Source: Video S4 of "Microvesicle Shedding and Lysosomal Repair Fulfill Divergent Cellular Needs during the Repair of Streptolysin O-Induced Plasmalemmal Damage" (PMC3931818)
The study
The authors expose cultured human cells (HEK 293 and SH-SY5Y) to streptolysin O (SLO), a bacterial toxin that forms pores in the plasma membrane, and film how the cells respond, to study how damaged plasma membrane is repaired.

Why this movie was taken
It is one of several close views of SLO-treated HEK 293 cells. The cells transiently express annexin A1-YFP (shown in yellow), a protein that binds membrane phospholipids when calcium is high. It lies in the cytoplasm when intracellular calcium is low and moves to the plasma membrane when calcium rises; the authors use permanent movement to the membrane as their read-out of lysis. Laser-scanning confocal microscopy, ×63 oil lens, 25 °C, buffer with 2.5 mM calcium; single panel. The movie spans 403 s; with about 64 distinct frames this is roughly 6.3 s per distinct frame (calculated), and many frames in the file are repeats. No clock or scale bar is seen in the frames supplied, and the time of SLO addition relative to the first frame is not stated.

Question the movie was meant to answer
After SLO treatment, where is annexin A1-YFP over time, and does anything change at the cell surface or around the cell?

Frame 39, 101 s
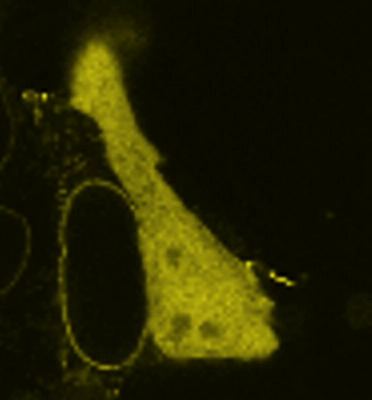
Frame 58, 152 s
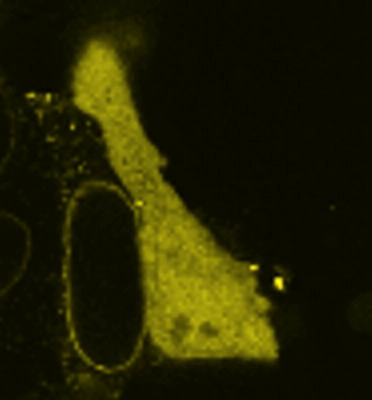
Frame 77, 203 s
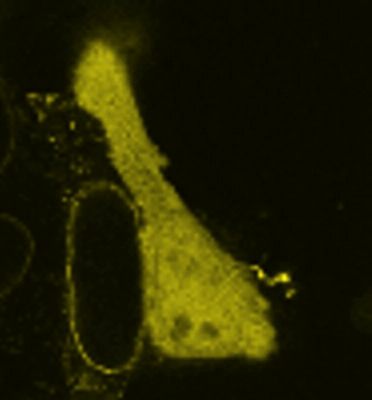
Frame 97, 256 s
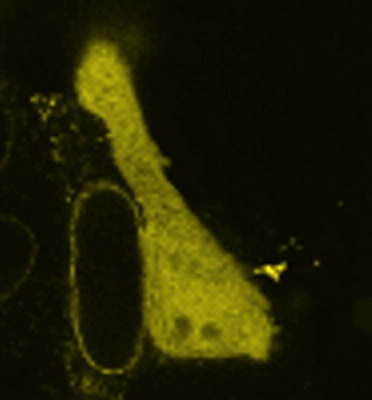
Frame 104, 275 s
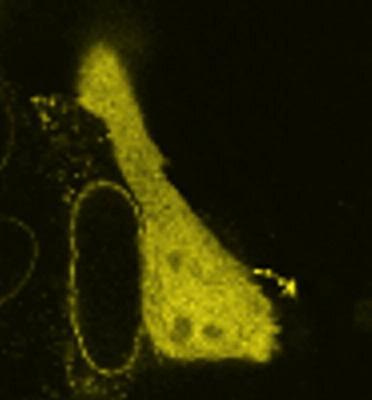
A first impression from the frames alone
One annexin-rich strand stays loaded for over five minutes while annexin binding elsewhere in the cell reverses in seconds. Seen: from about 67-80 s a strand brighter than the cytoplasm sits at one base on the flank. It folds, forks (about 262 s) and re-extends, while the body keeps soluble annexin with no rim. In the process, apparent membrane binding lets go within about 20 s. Known from the background: annexin A1 needs high calcium to stay on membrane, and the notes say toxin-free strands are usually dimmer than their cytoplasm. Inference: the strand behaves as a separate calcium compartment, or holds annexin in a cross-linked, slowly released form. A narrow neck could isolate pores without any shedding, making retention in a tether a form of damage containment. Whether the strand existed before the damage is not shown.

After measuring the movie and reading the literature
Annexin-rich strand persists while shedding pieces
One toxin-treated human cell grew an outward strand rich in the repair protein annexin A1 that was seen on and off for over five minutes with separate bright pieces beside it, which fits the vesicle-shedding repair the authors already describe and does not show a new way of holding damage without shedding.

Cells punctured by streptolysin O let calcium in, and annexin A1 then sticks to their membrane. The first reader saw a bright annexin strand lasting over five minutes on one surviving cell and proposed that it holds damage in isolation, without shedding.

The tests that idea needs (labelled toxin, a calcium sensor, photobleaching, z-stacks) cannot be run on a single-colour, single-plane movie. So the mechanism is untested.

The strand is real, on 1 cell. The flank is bare until about 64 s, apart from a fleck in the medium at 56 s. From 69 s annexin-rich material stands off one place on the edge. Its brightest pixels are a median 1.83 times the body and above it in 52 of 53 frames, detached pieces included. The body shows no annexin rim.

It is not shown to be one unbroken strand. Bright material reaches the edge in 43 of 53 frames. The head is apart from the base at 139-152 s, only a dim stub remains at 160-165 s, and separate bright bodies lie nearby at 133, 235, 339-352 and 403 s. Shedding with regrowth is the simpler reading; movement out of focus is not excluded.

The fast reversal elsewhere in this cell is weak. The interior of the upper process dims 3 times and recovers in 6-20 s, but the edge never brightens. A clean reversal exists in Video S6: one bleb's rim comes and goes while dots at its neck stay bright in 17 of 17 frames. Those are dots, and sealed vesicles would explain them.

A brightness rise at 275 s also lifts a dead neighbour's nuclear rim, so it is an imaging change.

In toxin-free Video S2, long wavy strands also persist. On the one cell measured they are no brighter than the cell in 8 of 9 frames, but 1 reached 1.33 times. Strands in toxin-treated S1 exceeded their cell in only 5 of 14 samples. Small annexin-rich objects rose from 2 to 27 in S1 and stayed at 3 in S2, one movie each. Shape and long life are therefore ordinary; enrichment probably goes with toxin.

The paper reports this event. Figure 3 shows this very cell with the strand arrowed at 630 s and a separate body at 900 s. The text says damaged membrane is quarantined in thin protrusions and shed, with calcium entry confined, and compares them with nanotubes that may stay attached. A preprint describes annexin A2 filopodia-like structures before shedding and infers high calcium in shed vesicles.

Only the timing is left as new. Annexin would be expected to stay on in a tube filled from 2.5 mM calcium medium, so neither slow release nor containment without shedding is shown.

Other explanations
1. Still-attached tube as a separate calcium compartment that contains pores without shedding (about 12%). For: bright component at the edge in 43 of 53 frames with no body rim. Against: separate bodies at 4 times; no calcium, toxin or exchange data. 2. Annexin cross-linked and slow to release at low calcium (about 5%). For: S6 dots stay bright in 17 of 17 frames beside a reversing bleb. Against: sealed calcium-filled vesicles explain this equally. 3. Toxin-independent nanotube or filopodium (about 5%). For: S2 has long-lived curly tubes, and 1 of 9 frames exceeded its cell. Against: 8 of 9 did not; this strand appears during recording and is about 1.8x. 4. Debris from the lysed neighbour attached to the flank (about 6%). For: a fleck is in the medium at 56 s, before the strand. Against: return to one base. 5. Display or imaging artefact (about 2%): the 275 s step alters ratios but does not create the strand.

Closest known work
Nearest, opened: PMC3931818 (source): same cell, same strand, same quarantine idea. Left as new: only the timing (on and off from 69 to 403 s, with a near-absence at 160-165 s). PMC11398502 (opened; preprint): 'annexin A2+ filopodia-like structures emerged rapidly after ablation, before shedding', shedding over 5-10 min while recruited annexin dissipates, and membrane-bound annexin in large vesicles read as much higher calcium there than in the cell; calpain cleavage relaxes annexin aggregates. Differs: annexin A2, laser wounds, HCT116 cells. PMC12847973 (opened): annexins and shedding against several pore-forming toxins, no strand kinetics in the passages read; it cites papers on SLO sequestered into blebs (PMC3124372) and blebbing protecting from lysis (PMC3131879), neither opened. PMC9800579 (abstract only): membrane cross-linking by annexins A1, A2 and A6.

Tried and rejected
Bleaching or display as the source of contrast: rejected, though the 275 s rise makes before/after ratios unsafe. Whole-cell rim event here: none; a similar rim measure does detect rims in S6. Rim event in the upper process: not found, only 3 interior dips. Fixed-box strand ratios in S1: mixed, 5 of 14 above 1, because strands leave the box or plane, so not used as support. S1/S2 object counts: sampled every 20th kept image (40 file frames), include filopodia, and S1 already has 24 thin objects against 15 in S2 at the first sample.

